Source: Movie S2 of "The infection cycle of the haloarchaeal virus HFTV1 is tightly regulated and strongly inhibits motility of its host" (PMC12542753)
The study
The authors infect the salt-loving archaeon Haloferax gibbonsii LR2-5 with the lytic tailed virus HFTV1, and follow viral and host gene expression by RNA sequencing over the infection. They also film live cells to measure swimming. Uninfected cells of this strain can swim in liquid using the archaellum, a rotating filament; cells are rod-shaped and motile in early exponential phase and disc-shaped and non-motile in stationary phase.

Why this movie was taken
It is the infected sample of a pair; Movie S1 shows cells under standard conditions. Cells were grown to mid-exponential phase and, for the swimming assay, infected at a multiplicity of infection of 10. Single panel, phase-contrast time-lapse microscopy at 45 °C, with no fluorescent marker. The printed clock runs from 0 to 59 s over 48 frames (about 1.25 s apart if evenly spaced). Scale bar 20 µm. The time after infection is not given for this file; the assay used 60, 180 and 300 min.

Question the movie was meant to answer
How do cells in an HFTV1-infected culture move, and how does this compare with uninfected cells?

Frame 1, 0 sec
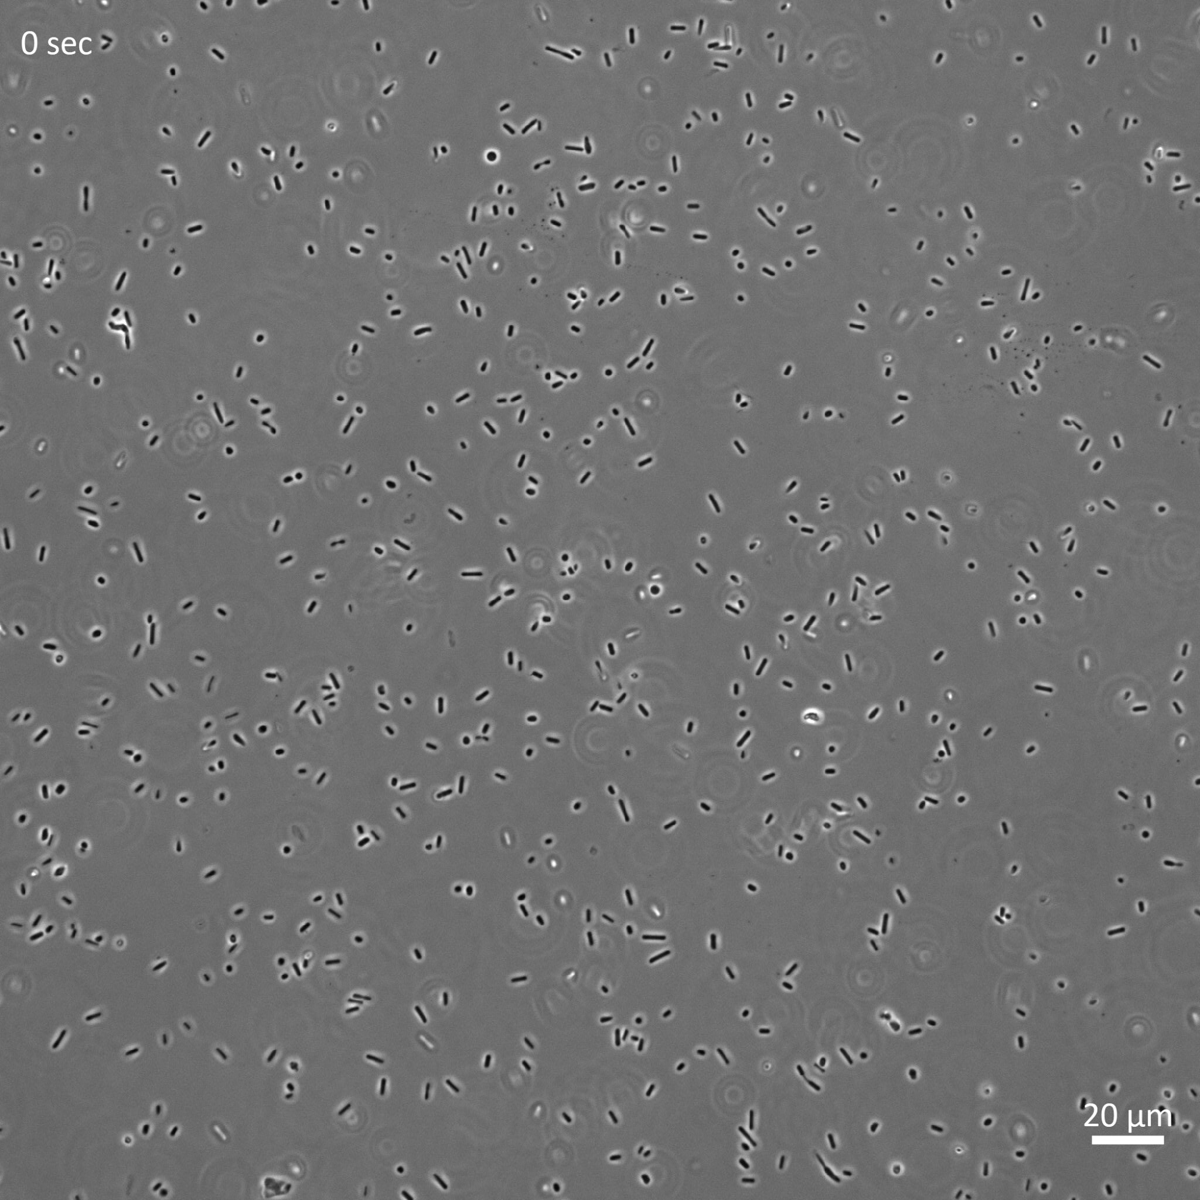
*Haloferax gibbonsii* swims by rotating archaella, thin surface filaments. In archaea generally, ATP hydrolysis at a membrane-embedded motor drives this rotation, so swimming depends both on archaellin and motor proteins and on the cell's energy supply. HFTV1 is a lytic tailed virus that must divert host transcription, translation and energy into new virions before the cell bursts. It adsorbs to this host unusually fast (PMC9973310), so at a multiplicity of 10 nearly every cell should receive virus. The movie asks whether cells in such a culture still swim. Uninfected LR2-5 rods average about 6.5 µm/s (PMC7921747), so a normal swimmer should shift by some 8 µm, two or three cell lengths, between frames, whereas Brownian motion would only jiggle it and flow would carry neighbours together.

Most cells are still intact: their dense cytoplasm makes them phase-dark, and the population has not lysed en masse. That is expected, because in other work virus release began about 6 h after infection (PMC9973310), later than the assay's last time point. Many are rods about 2–5 µm long, the shape associated with motility in this strain; the shorter or round profiles could be short cells, discs or rods seen end-on. A few pale cells may be lysed ghosts but could equally lie out of focus. Neither virions nor archaella are resolved, so infection stage and archaellation remain unknown, and one frame cannot show who is swimming.

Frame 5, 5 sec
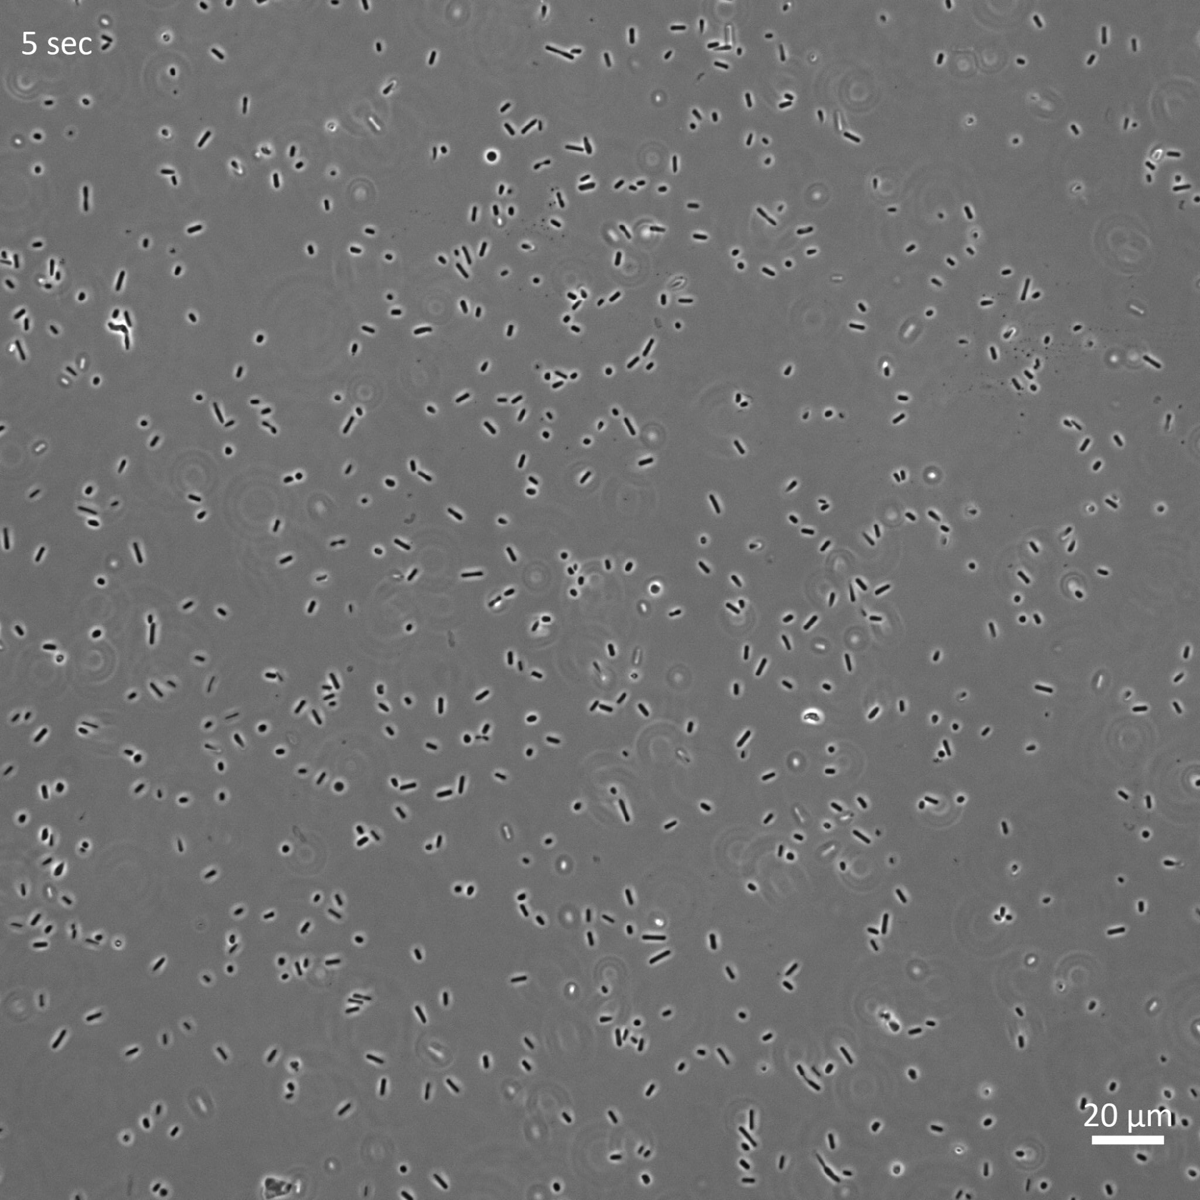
Most cells are held at the surface rather than swimming: about nine in ten in-focus rods and round cells keep their place to within a micrometre for 5 s. That suggests attachment, since a free rod this size, even with its archaella stopped, should visibly drift and turn by Brownian motion. Type IV pili mediate adhesion in other *Haloferax*, so pili could be the tether here. Stationary cells therefore do not by themselves show that HFTV1 has stopped the archaellar motor.

A small minority already swims. In the left half of the field a round, phase-dark cell passes attached rods and runs almost straight leftward, about 20 µm in just under 4 s (5–6 µm/s). Nearer the left edge another cell comes into focus and curves left and then downward at about 6–7 µm/s, and a compact cell among the upper-central clusters moves left and then turns down. Their paths differ and outpace their neighbours, so rotating archaella are the likely cause.

Most suspended cells instead drift together toward the lower edge at about 1 µm/s, as slow flow would carry them.

A few pale rods become phase-dark as they move into focus, so at least some suspected ghosts were intact cells out of focus. I see no convincing lysis.

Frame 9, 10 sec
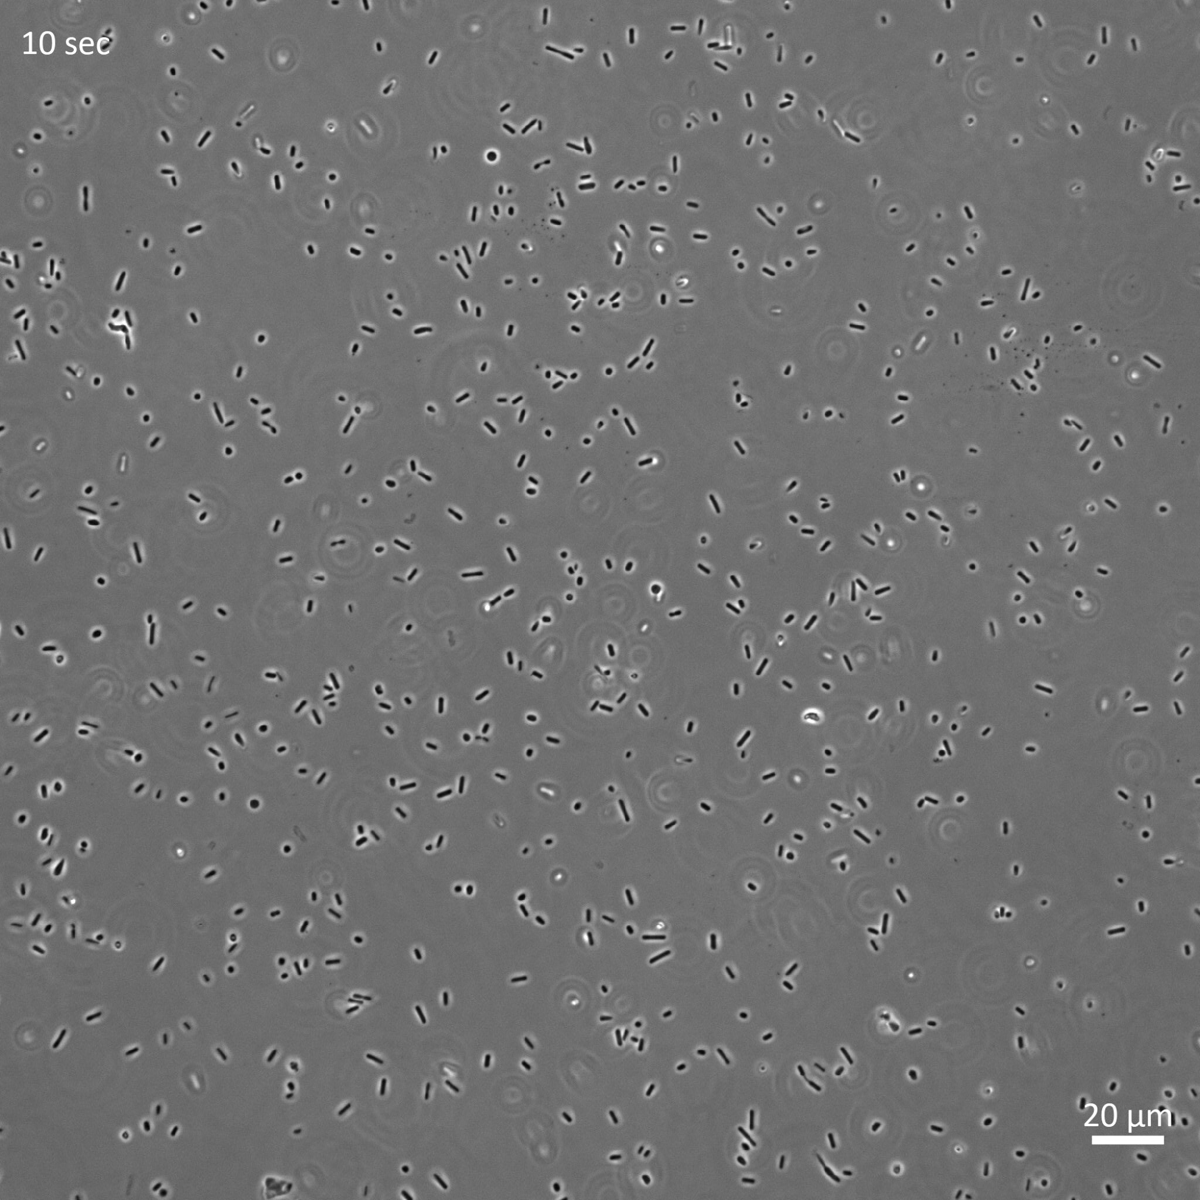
Swimming continues in a few cells, and some now trace curved paths. The round, phase-dark cell keeps running leftward for another 24 µm or so in 5 s (about 5 µm/s). The cell near the left edge bends from down to down-and-right at 6–8 µm/s. Among the upper-central clusters a compact, in-focus cell goes down, right, up and back left, nearly closing an anticlockwise loop roughly 15 µm across at about 8 µm/s. A loop of that size is too wide for a cell spinning on a tether, so it is probably swimming close to the surface; bacteria circle there because body and filament counter-rotate (PMC4438609), and a rotating archaellum could do the same.

Most suspended cells are passengers rather than swimmers. Several in the central region move in much the same direction, toward the lower edge, at about 1.1–1.3 µm/s, so slow flow, perhaps convection in the warmed chamber, plus Brownian jitter is the simpler explanation for them.

Most of the culture stays anchored, with the same in-focus rods and round cells holding position for a further 5 s, and the bright-rimmed cell right of centre persists unchanged. I see no attached cell clearly bursting. Whether HFTV1 is responsible for the stillness requires the uninfected comparison.

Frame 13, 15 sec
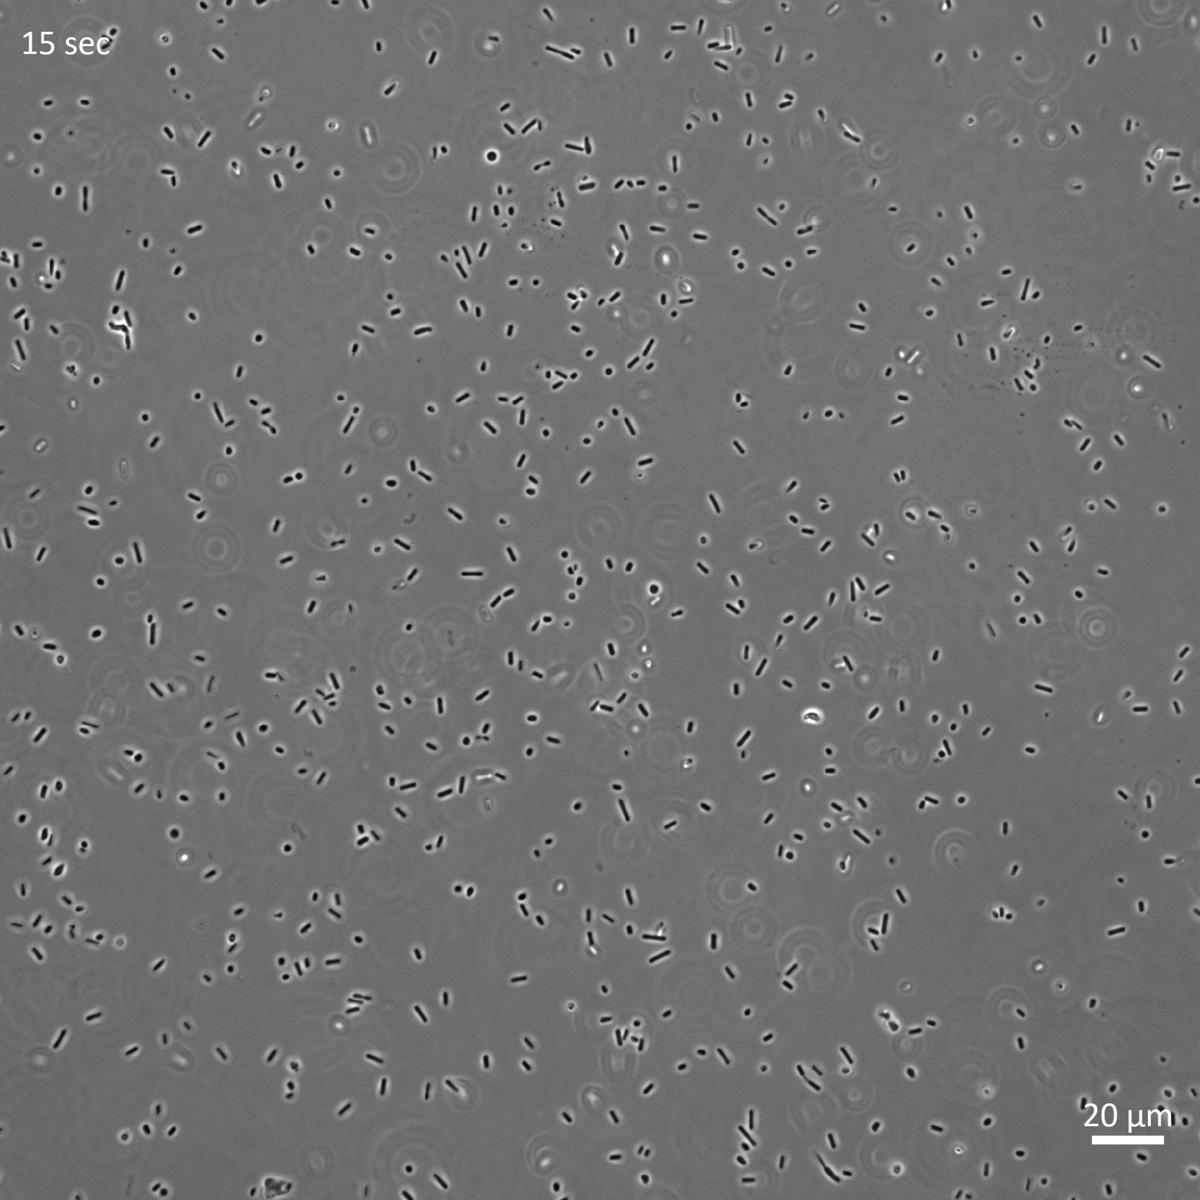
Several cells are clearly swimming under their own power. Near mid-field, a pale rod moves almost straight toward the left edge, passing over an attached rod and covering about 18 µm in 5 s (roughly 3.5 µm/s). That is too far and too directed for diffusion, and it cuts across the prevailing drift, so archaellar rotation is the likely cause. A compact dark cell enters from the left edge and crosses inward in steps of about 15 µm (10–12 µm/s), faster than the 6.5 µm/s average reported for uninfected LR2-5 (PMC7921747). The round, phase-dark cell continues left, now bending downward, by about 24 µm, and two compact cells among the upper-central clusters keep turning anticlockwise. Whether any of these individuals is infected is unknown; if they are, HFTV1 has not yet disabled their motors or energy supply.

Most other suspended cells still drift toward the lower edge. Strongly defocused cells often travel 7–9 µm, while several nearer focus move only 2–4 µm, as expected if flow slows close to the surface. A few depart from this pattern, so weak swimming may be hidden within it.

Most cells remain attached, and I see no clear lysis.

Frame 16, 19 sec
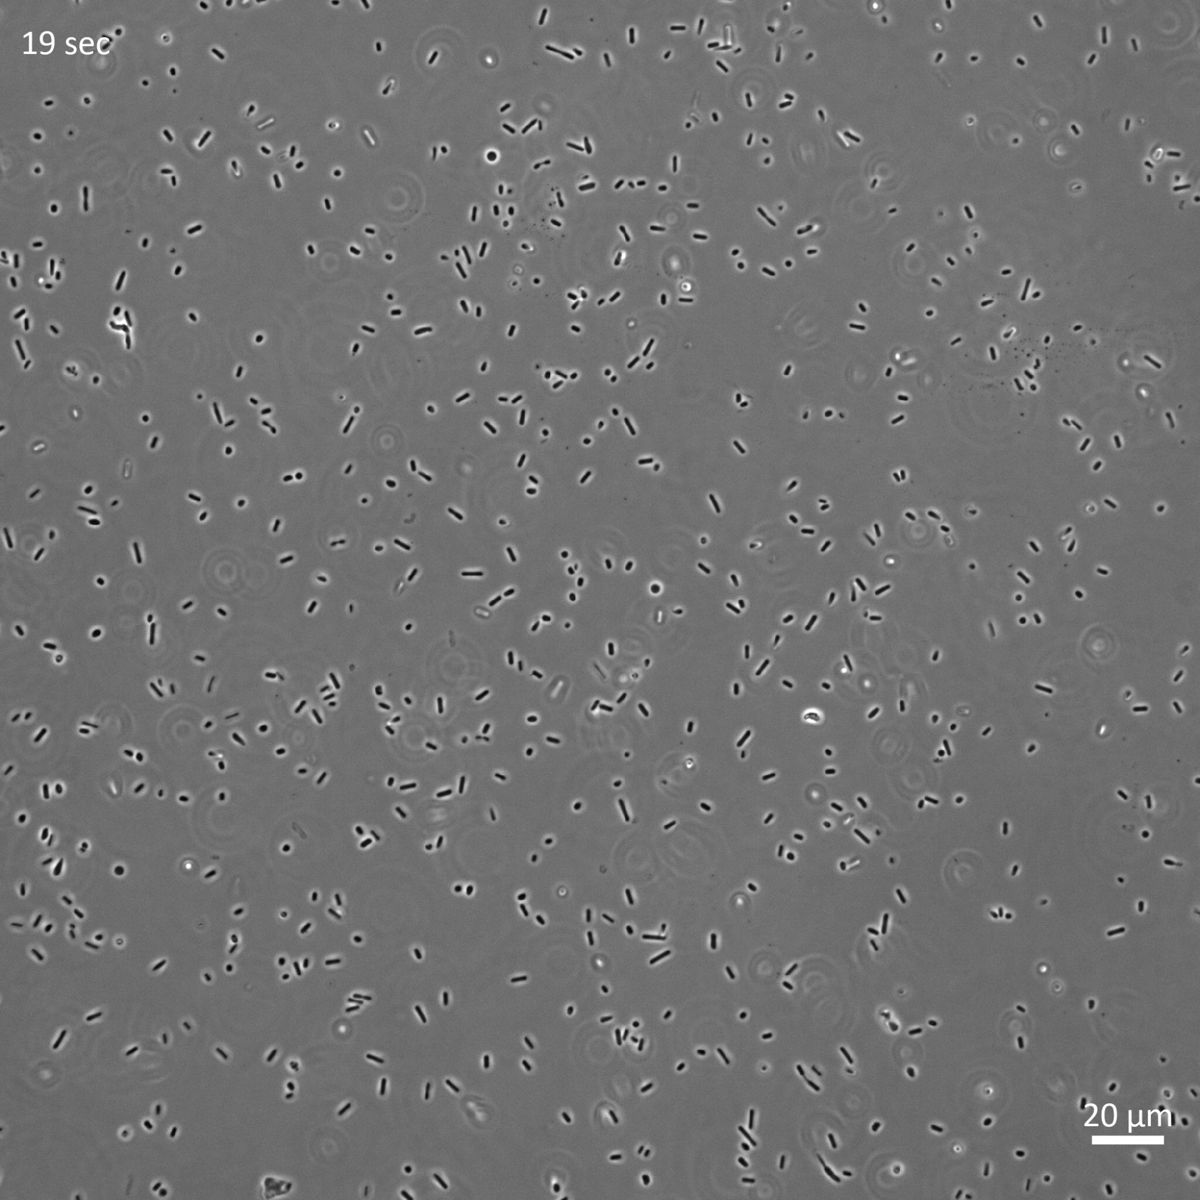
Swimming remains confined to a few cells, but some of these are vigorous. Near the left edge, the compact cell that came in from the side curves from rightward to upward, covering nearly 40 µm in under 4 s (about 10 µm/s), and a second compact cell heads up the field there, against the drift, at roughly 5 µm/s. Lower down, the round, phase-dark cell takes successive steps leftward and down, covering about 18 µm (roughly 4–5 µm/s). A bright suspended neighbour shifts only about 2 µm down the field, so local flow does not easily explain the run. This cell has kept its round outline since early in the movie, so outline alone does not predict who swims.

The pale rod seen crossing mid-field probably continues too: it travels another 16 µm or so, but veers toward the lower edge while blurring, as if leaving the focal plane. Drift may contribute to that bend.

Most other suspended cells move about 3–8 µm with the drift, and most of the culture stays attached without clear lysis. Swimming is therefore rare but present; these swimmers may be uninfected, or infected with enough energy to keep their motors turning.

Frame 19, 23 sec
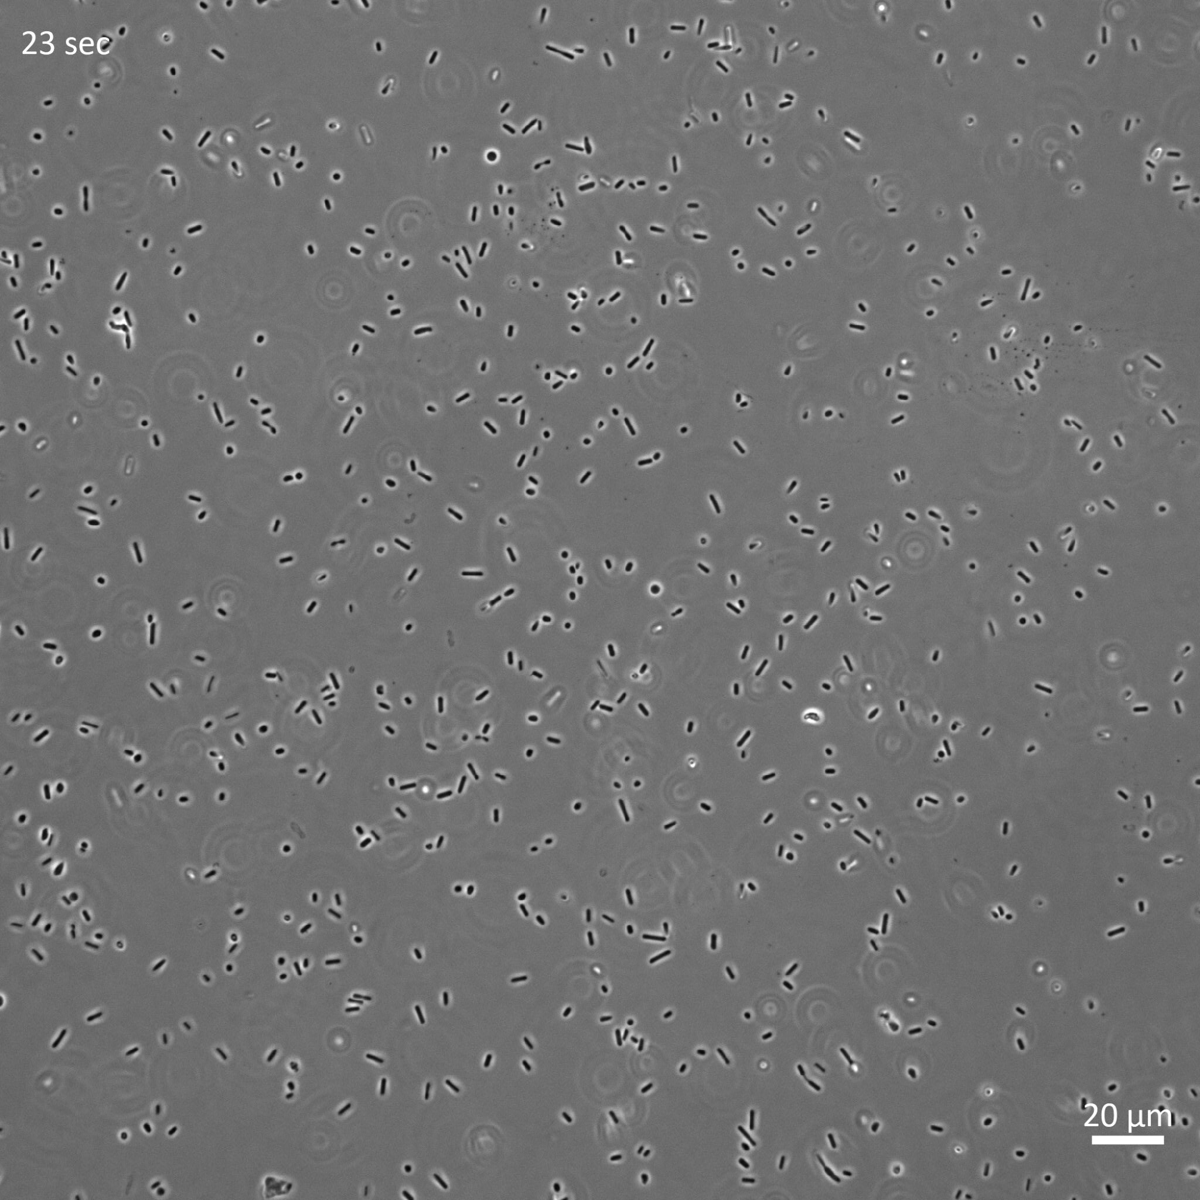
A compact, phase-dark cell near the left edge gives clear evidence of archaellar thrust, because it runs up the field against the drift before bending left. It covers about 32 µm net (roughly 8 µm/s) in steps of 10–13 µm, while a ringed suspended cell farther inward drifts about 7 µm the opposite way. Flow or diffusion cannot easily explain that. It stays sharp and distinctive between frames, so its identity is fairly secure; its infection status is unknown.

The round, phase-dark swimmer continues leftward and down, slowing beside an attached cluster.

Among the inner cells, one defocused cell comes sharply into focus while moving about 15 µm down the field, and its steps shorten as it sharpens. It may be descending into slower flow near the surface, or swimming with the drift.

Most cells stay attached, and I see no clear lysis.

